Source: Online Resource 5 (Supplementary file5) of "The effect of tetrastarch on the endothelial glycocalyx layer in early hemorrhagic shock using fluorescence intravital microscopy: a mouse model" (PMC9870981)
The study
The authors withdraw 1.5 mL of blood from anaesthetised male BALB/c mice in two steps, replacing each with an equal volume of saline, albumin or the starch HES130 in different orders. Controls have no withdrawal or infusion. They view skin vessels through a dorsal skinfold chamber by intravital fluorescence microscopy.

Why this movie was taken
It is one of four movies (Online Resources 3-6) showing tracers in skin vessels. Two tracers were injected after treatment: FITC-HES130 (labelled starch, 130 kDa) and TMR-DEX40 (labelled dextran, 40 kDa). This is a single greyscale panel; brighter means more tracer signal. The caption and frames do not say which tracer or treatment group is shown. The related still images were taken 60 min after tracer injection, though the text also mentions 30 min. Frame interval and scale are not given.

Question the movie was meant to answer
How is the injected tracer distributed across the vessel interior, along the vessel wall and in the surrounding tissue?

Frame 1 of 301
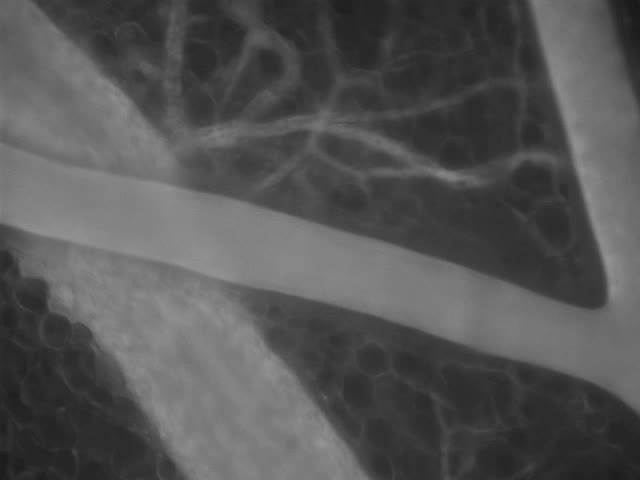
These are blood vessels of mouse skin, carrying a fluorescent tracer in their plasma through a bed of fat. The smooth, sharply edged, branching vessel is probably an arteriole, and the wider vessel it crosses is probably a venule. Thin branching vessels, including probable capillaries, run among rounded, dark adipocytes that exclude the tracer.

Endothelial cells line these vessels and carry a glycocalyx, a hydrated coat of proteoglycans, glycosaminoglycans and bound plasma proteins. From other work, it limits how closely large molecules approach the endothelium and helps restrain leakage; hemorrhage can shed it. The experiment asks whether starch or dextran stays in the plasma, enters or binds this wall layer, or escapes into tissue.

At this moment most of the tracer is still intravascular, as both large lumens are far brighter than the fat. The arteriole's even signal fits fast flow blurring its red cells, whereas the venule's mottling suggests slower-moving red cells displacing labelled plasma. The venule's grainy, slightly brighter margins could reflect tracer at the wall or a cell-poor plasma layer; widefield blur prevents a choice. Faint outlines around adipocytes may be capillaries, leaked tracer or autofluorescence. One frame cannot establish flow or leakage, and the treatment is unknown.

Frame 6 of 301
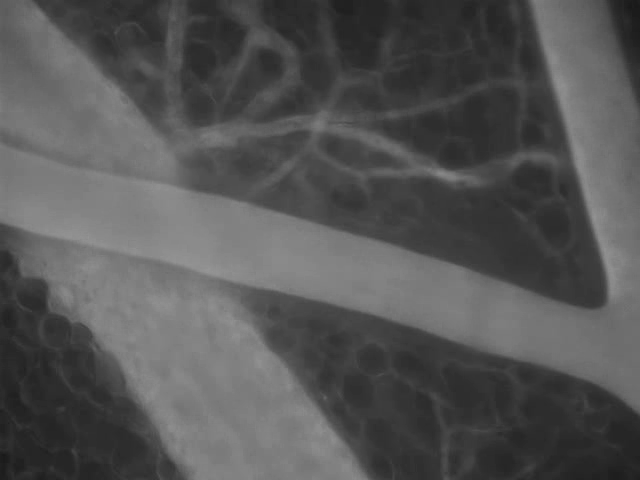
The venule is carrying blood toward the arteriole crossing and on beyond it: the grain beside its walls shifts that way from frame to frame while the walls stay in place, as expected if red cells stream through and displace labelled plasma. In the middle the pattern moves about twice as far per frame and largely renews itself. Brighter grains along the margins travel with this stream and come and go, which favours plasma gaps between moving cells over tracer bound in fixed patches; a steady, thin wall-bound layer could still lie hidden beneath them. A thin vessel leading to the crossing carries its fine speckle toward the venule, so it is probably a draining tributary.

The arteriole stays evenly filled, consistent with flow fast enough to blur its cells. It narrows by a little over 1%, too little to see by eye, while the venule shows no such change. The spaces around the adipocytes do not brighten, so no new leakage is detectable over this interval. That is too brief a look to judge barrier function, and tracer that escaped before recording would not be revealed by it.

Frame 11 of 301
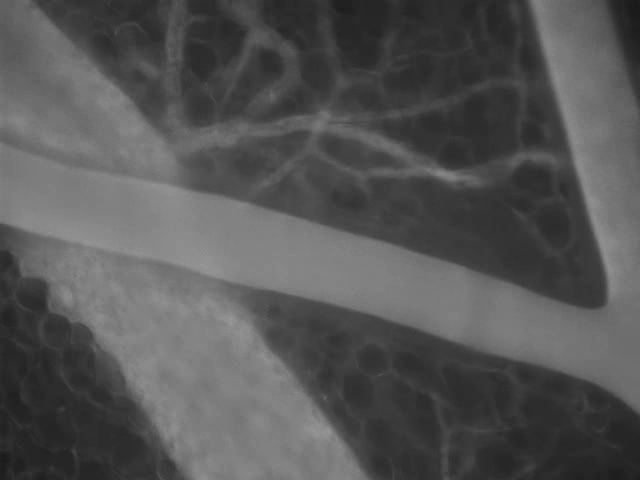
The arteriole now reverses its narrowing: it is narrowest around frame 8 and has widened by about 1.5% by frame 11. Over the same frames the grain in the arteriole's side branch moves away from the fork faster than before. Blood therefore leaves the fork through this branch, as an arteriole's should, and a rise in driving pressure probably both stretches the wall and speeds the flow.

The venule's red cells and plasma gaps form fine, sharp grain near both walls but broader, softer blotches along the middle. Drag at the wall slows blood there: the marginal grain moves only about 40% as far per frame as the central pattern, so faster central cells probably blur more during each exposure. The shorter light path through the vessel's curved edge, where fewer cells overlap, could add to the contrast.

Bright patches repeatedly form and change shape along the venule's margin just upstream of the crossing. Their turnover again fits cell-poor plasma passing near the wall better than tracer fixed in the glycocalyx, although it does not exclude a thin bound layer. The spaces around the adipocytes show no progressive brightening, so there is still no detectable new leakage.

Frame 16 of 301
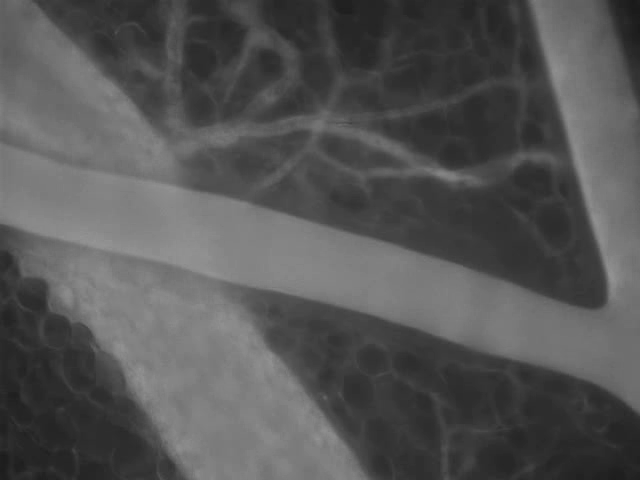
The arteriole completes its widening, reaching its broadest calibre at about frame 15, some 2.5% wider than at frame 8; its opposite walls move apart, so this is true distension and not a shift of the tissue. The venule does not follow it.

The thin vessels give further evidence of perfusion. The bright spot where several of them meet or overlap dims by about 4% at the end of this interval, and small brighter segments appear briefly in the looped vessel nearby while the vessel outlines stay put. Red cells and plasma gaps probably pass through these narrow lumens unevenly, changing how much labelled plasma each segment holds; slight focus drift or video compression could add to the dimming.

In the venule, the bright marginal patch just upstream of the crossing weakens as other grains appear along both walls. This further supports moving plasma there, without excluding a thin, constant tracer layer in the glycocalyx. The arteriole shows no separate bright rim along most of its wall, but widefield blur could hide one. The haze beside it and the outlines around adipocytes do not progressively brighten, so new leakage remains undetected.

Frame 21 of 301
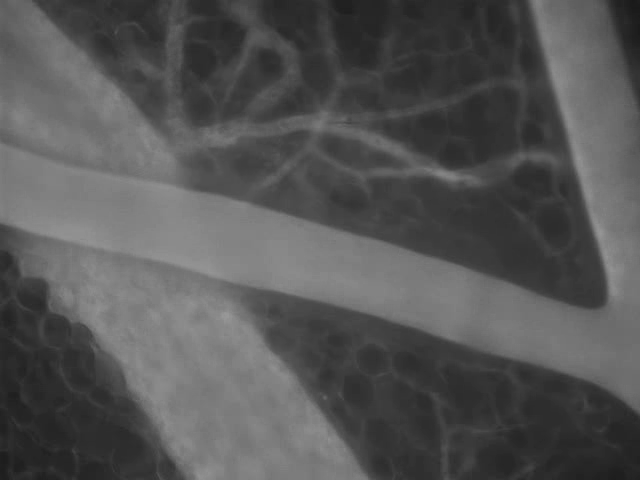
The thin vessels that run to the venue of the arteriole crossing drain into the venule there: their grainy column of red cells and labelled plasma moves toward it, both in the vessel running down from the fat and in the one coming from the meeting point. This fits small collecting vessels joining a venule, although the exact opening is blurred.

The arteriole begins to narrow again after its maximum, by less than 1%, and the venule's calibre shows no matching change. Farther along the thin network, the segment where two thin vessels join stays bright while the grain elsewhere changes. A lasting bright spot fits a greater depth of labelled plasma where vessels join or overlap better than one passing plasma gap; tracer held locally at the wall is possible but not shown. The meeting point that had dimmed recovers most of its brightness by frame 21, so that dimming was a fluctuation.

The venule's marginal patch just upstream of the crossing fades, returns and fades again, so its earlier weakening was part of this fluctuation, not a lasting loss of wall signal. The spaces around the adipocytes still show no progressive brightening.

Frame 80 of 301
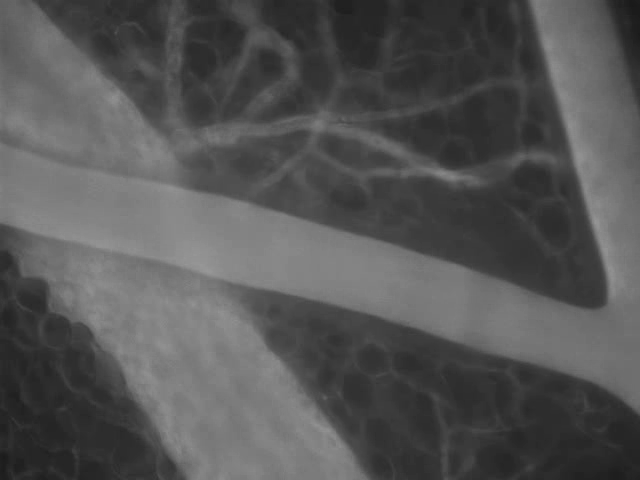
The arteriole proves to be pulsing: over this longer interval it widens and narrows again and again by about 3%, once every 20 or so frames, with a quicker rise than fall. Blood in its side branch surges as the wall stretches, reaching roughly twice the speed it has just before each rise. A travelling heart pulse is the likely cause, though without the frame interval breathing cannot be ruled out. The venule does not share the rhythm, as expected once small vessels have damped the pulse.

Plasma stays about as bright, and the spaces around the adipocytes gain no detectable tracer. Any leakage is therefore too slow to show here, or is balanced by removal; tracer that escaped earlier would still go unseen.

Flow is uneven in the thin network. In the lower of the two vessels that join at the bright segment, and beside the meeting point, single cell-sized dark gaps creep toward the meeting point many times more slowly than cells in neighbouring tributaries. They are probably blood cells in nearly stalled capillaries.

On the venule's margin beside the adipocytes, a small rounded bright spot varies in strength but stays at the same place. Its fixed position suggests a local structure, such as a small joining vessel, a wall fold or a site holding tracer.

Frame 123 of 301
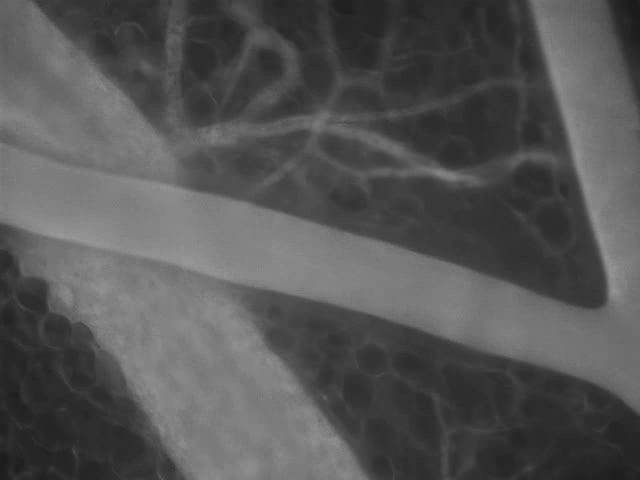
The arteriole keeps pulsing by about 3% around a steady mean calibre, red cells keep reshuffling the venule's mottling, and the spaces around the adipocytes gain no detectable tracer.

The fixed bright spot on the venule's margin beside the adipocytes persists inside a rounded, darker outline, although its strength fluctuates; spot and outline have been there since the first frame. It is nearly as large as the smaller neighbouring adipocytes, which makes a single adherent leukocyte unlikely. It is more probably a fat cell over the vessel edge, bending the venule's light, or a small vessel seen end-on. A wall fold or local tracer deposit is less likely but not excluded, so the spot should not count as evidence of glycocalyx binding.

In the thin network, a short link between two branches above the meeting point brightens gradually by about 8%, while the meeting point itself shows no matching change. Plasma content probably varies between these narrow lumens, but a small focus shift could do the same. The dark cells in the nearly stalled capillary creep on toward the meeting point.

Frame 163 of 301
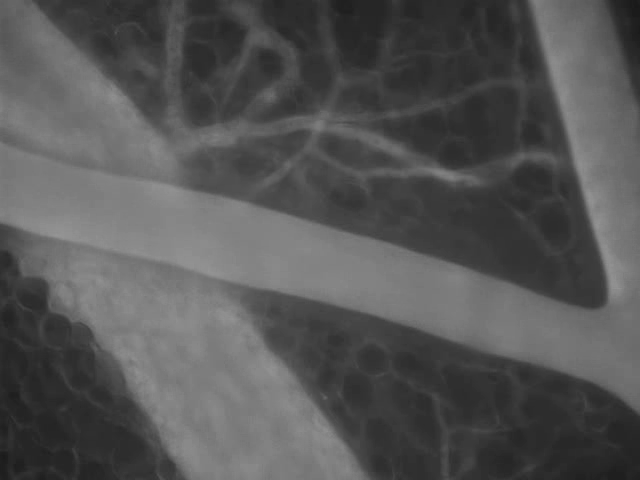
A rise of plasma passes through the thin network: the tributary running to the crossing brightens by about 7%, peaking near frame 152, and then fades back. Fewer red cells probably occupied that stretch for a time. In the looped vessel, which drains toward this tributary, the lower limb again holds a short bright segment; such segments come and go there every 10 to 25 frames, consistent with uneven spacing of red cells and plasma.

The arterial side branch carries a bright strip along its inner wall, from the fork's inner corner up the whole visible length, and its signal falls steadily toward the outer wall. Blood moves somewhat more slowly along this strip than in mid-stream. The dividing stream probably leaves cell-poor plasma on this side; in microchannels a daughter branch likewise receives plasma-rich blood (PMC3790673). Curved-edge optics, a tilted focal depth or bound tracer could contribute.

The arteriole keeps pulsing around the same mean calibre. In the venule, the patch just upstream of the crossing is among several marginal grains that appear, fade and return. The spaces around the adipocytes gain no detectable tracer, so there is still no sign of new leakage or of tracer building up along the wall.

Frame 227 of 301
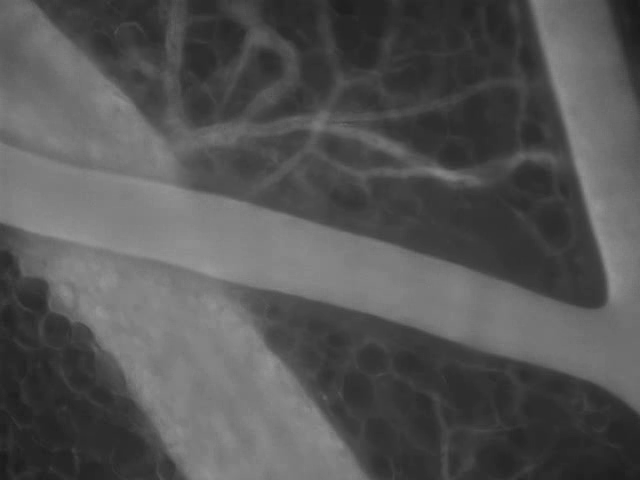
The microcirculation is still in pulsatile perfusion late in the recording: the arteriole swings by about 3% around an unchanged mean calibre, venular red cells keep redistributing plasma without a matching pulse in venule width, and the spaces around the adipocytes gain no detectable tracer. Tracer is therefore still largely retained in plasma, without visible build-up at the wall.

The crossing offers a lasting detail. A dim band follows the arteriole's edge where it borders the venule, while the venule's mottling changes beside it. The band may be the arteriole's wall, whose smooth muscle probably excludes tracer and scatters or bends the venule's light. The venule could instead be flattened there, holding less plasma. Either way, no bright sleeve of tracer surrounds the arteriole at this scale, although a thin glycocalyx signal would be unresolved.

In the looped thin vessel, the lower limb is evenly filled again between brief bright segments, as expected of passing plasma. In the nearly stalled capillary, the leading dark cell has crept only about two thirds of an adipocyte's diameter since the recording began. The venule's rounded marginal spot is still at the same place, supporting a fixed structure.

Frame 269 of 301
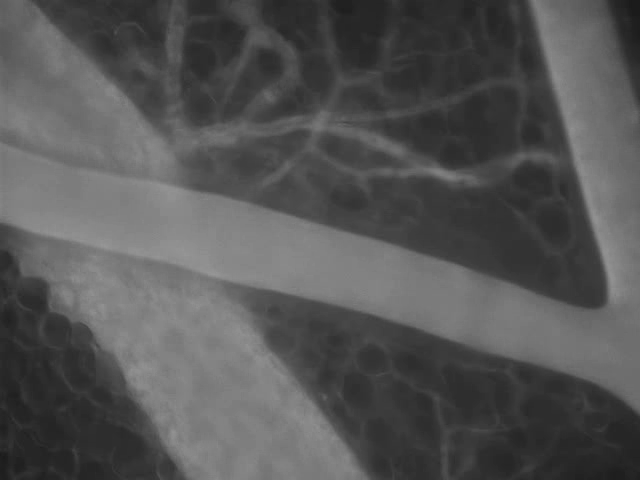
The arteriole continues to pulse around a steady mean calibre with unchanged plasma signal, and the spaces around the adipocytes gain no detectable tracer, so neither new leakage nor build-up at the wall is apparent.

In the venule, beneath the flickering grain, brighter and dimmer bands run along the vessel's axis and keep the same positions across its width. They probably are parallel streams with different proportions of red cells, delivered by separate tributaries before this field and still unmixed because the flow is laminar. The central pattern also moves about two to three times as far per frame as the marginal grain, which supports the earlier idea that central cells blur more during each exposure. The grain sharpens and softens from frame to frame, perhaps because flow speed varies, though video compression could do the same.

The looped thin vessel again holds a short bright segment in its lower limb, and the thin vessel running toward the crossing looks more broken into light and dark patches. Both fit uneven trains of red cells and plasma. The venule's rounded marginal spot is again less distinct, within its earlier fluctuation.

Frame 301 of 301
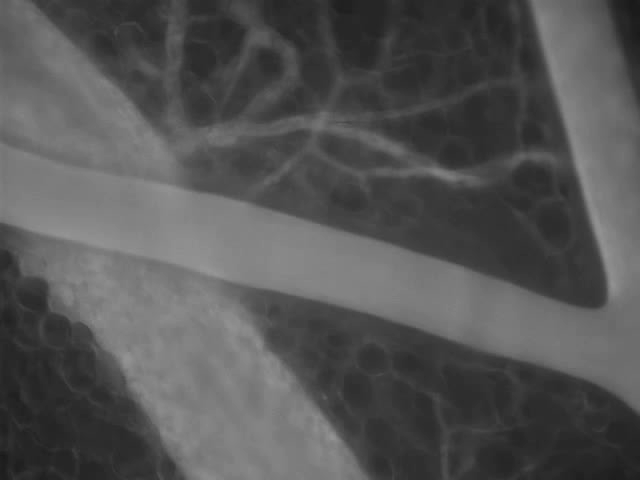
The microcirculation ends the recording in the same pulsatile perfusion: the arteriole still swings by about 3%, red cells keep rearranging the venule's labelled plasma, and the looped thin vessel's lower limb is evenly filled again. The leading dark cell in the nearly stalled capillary has covered only about one adipocyte diameter since the first frame.

The arteriole is not perfectly uniform. Its edge over the venule stays brighter than its middle, by about 10%, and a small spot there strengthens for a few frames and fades, as it has done at this place before. Light from the venule behind and the curved vessel edge probably give the steady part; passing cell-poor plasma, changing venular light or compression could give the flares. Along the wall over fat the arteriole has no such bright edge, which argues against a tracer coat as the cause.

Across the movie, the tracer stays mainly in the plasma, with no resolved continuous bright coat along the walls and no progressive gain around the adipocytes. This fits a barrier retaining most tracer over the recorded interval. It cannot show whether the glycocalyx is intact, exclude a thin bound layer or earlier leakage, or reveal a treatment effect without a comparison between treatments.

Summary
Blood carries the tracer in its plasma through a probable arteriole, a venule and thin vessels among skin fat. Endothelium and its glycocalyx normally restrain such large molecules. From frame 1 to 301 perfusion was steady on average but pulsatile: the arteriole widened and narrowed by about 3% every 21 frames around an unchanged mean, and blood in its side branch ran away from the fork, roughly doubling in speed at each widening. This resembles a heart pulse, but breathing is not excluded; in mice under ketamine–xylazine the two rates are close (236 and 183 per minute, PMC8222234). The venule did not share the pulse. Its blood flowed toward the arteriole crossing and beyond, about three times faster at the centre than at the walls, and thin tributaries drained into it at the crossing. Their filling fluctuated: the meeting point dimmed at frame 16 and had recovered by about frame 21, the loop's lower limb flashed every 10–25 frames, and the tributary at the crossing filled with brighter plasma around frame 152. In a nearly stalled capillary, a dark cell advanced only about one adipocyte diameter in the whole movie. The spaces around adipocytes gained no detectable tracer. Without a frame interval or scale, no absolute speed or duration can be given.

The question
The movie answers this partly. Tracer lies mainly inside vessels: both large lumens far outshine the fat in every frame. Along the wall, no continuous bright coat is resolved; over fat, the arteriole's edges are 2–5% dimmer than its axis in every frame. Online Resource 3 shows the same field, probably with the other tracer, and there the edges are 4–9% brighter than the axis throughout. A bright rim can therefore be recorded in this vessel, and its absence here is a real difference between the two signals. The rim could be bound tracer or a cell-poor plasma layer that shows better at that wavelength; the files do not say which tracer is which. The venule's marginal grains here move with the blood, which favours plasma over stable binding, but blur could hide a thin glycocalyx layer. In tissue, faint outlines around adipocytes are present from frame 1 and do not brighten by frame 301. In an earlier study from this model, labelled dextran leaked slowly even in untreated mice, measured over 5–90 min (PMC6992552), so a brief movie would miss it. With treatment unidentified, the movie cannot show glycocalyx integrity or a tetrastarch effect.

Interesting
First, the venule's grain is finer and slower at its walls, and fixed brighter and dimmer bands run along its length. Wall drag and motion blur explain the grain well; unmixed streams from separate tributaries are my leading guess for the bands. I am sure of both patterns and moderately confident of the causes. Labelled red cells followed upstream would decide.

Second, cell-sized dark gaps creep along a capillary roughly thirty times more slowly than cells in nearby tributaries. They are probably red or white blood cells in a vessel with little driving pressure; plugging by a leukocyte is possible. I am confident of the creep, unsure of the cell type. The other recording of this field does not show it, so it may be intermittent. A leukocyte label would decide.

Third, the arterial side branch is brightest along its inner wall, where blood is slower (11 against 14–15 units per frame), and fades toward the outer wall. A cell-poor stream from the fork, edge optics or bound tracer could do this; confidence in any one is low. Particle tracking would test the first, and tracer washout or enzymatic glycocalyx removal the last.

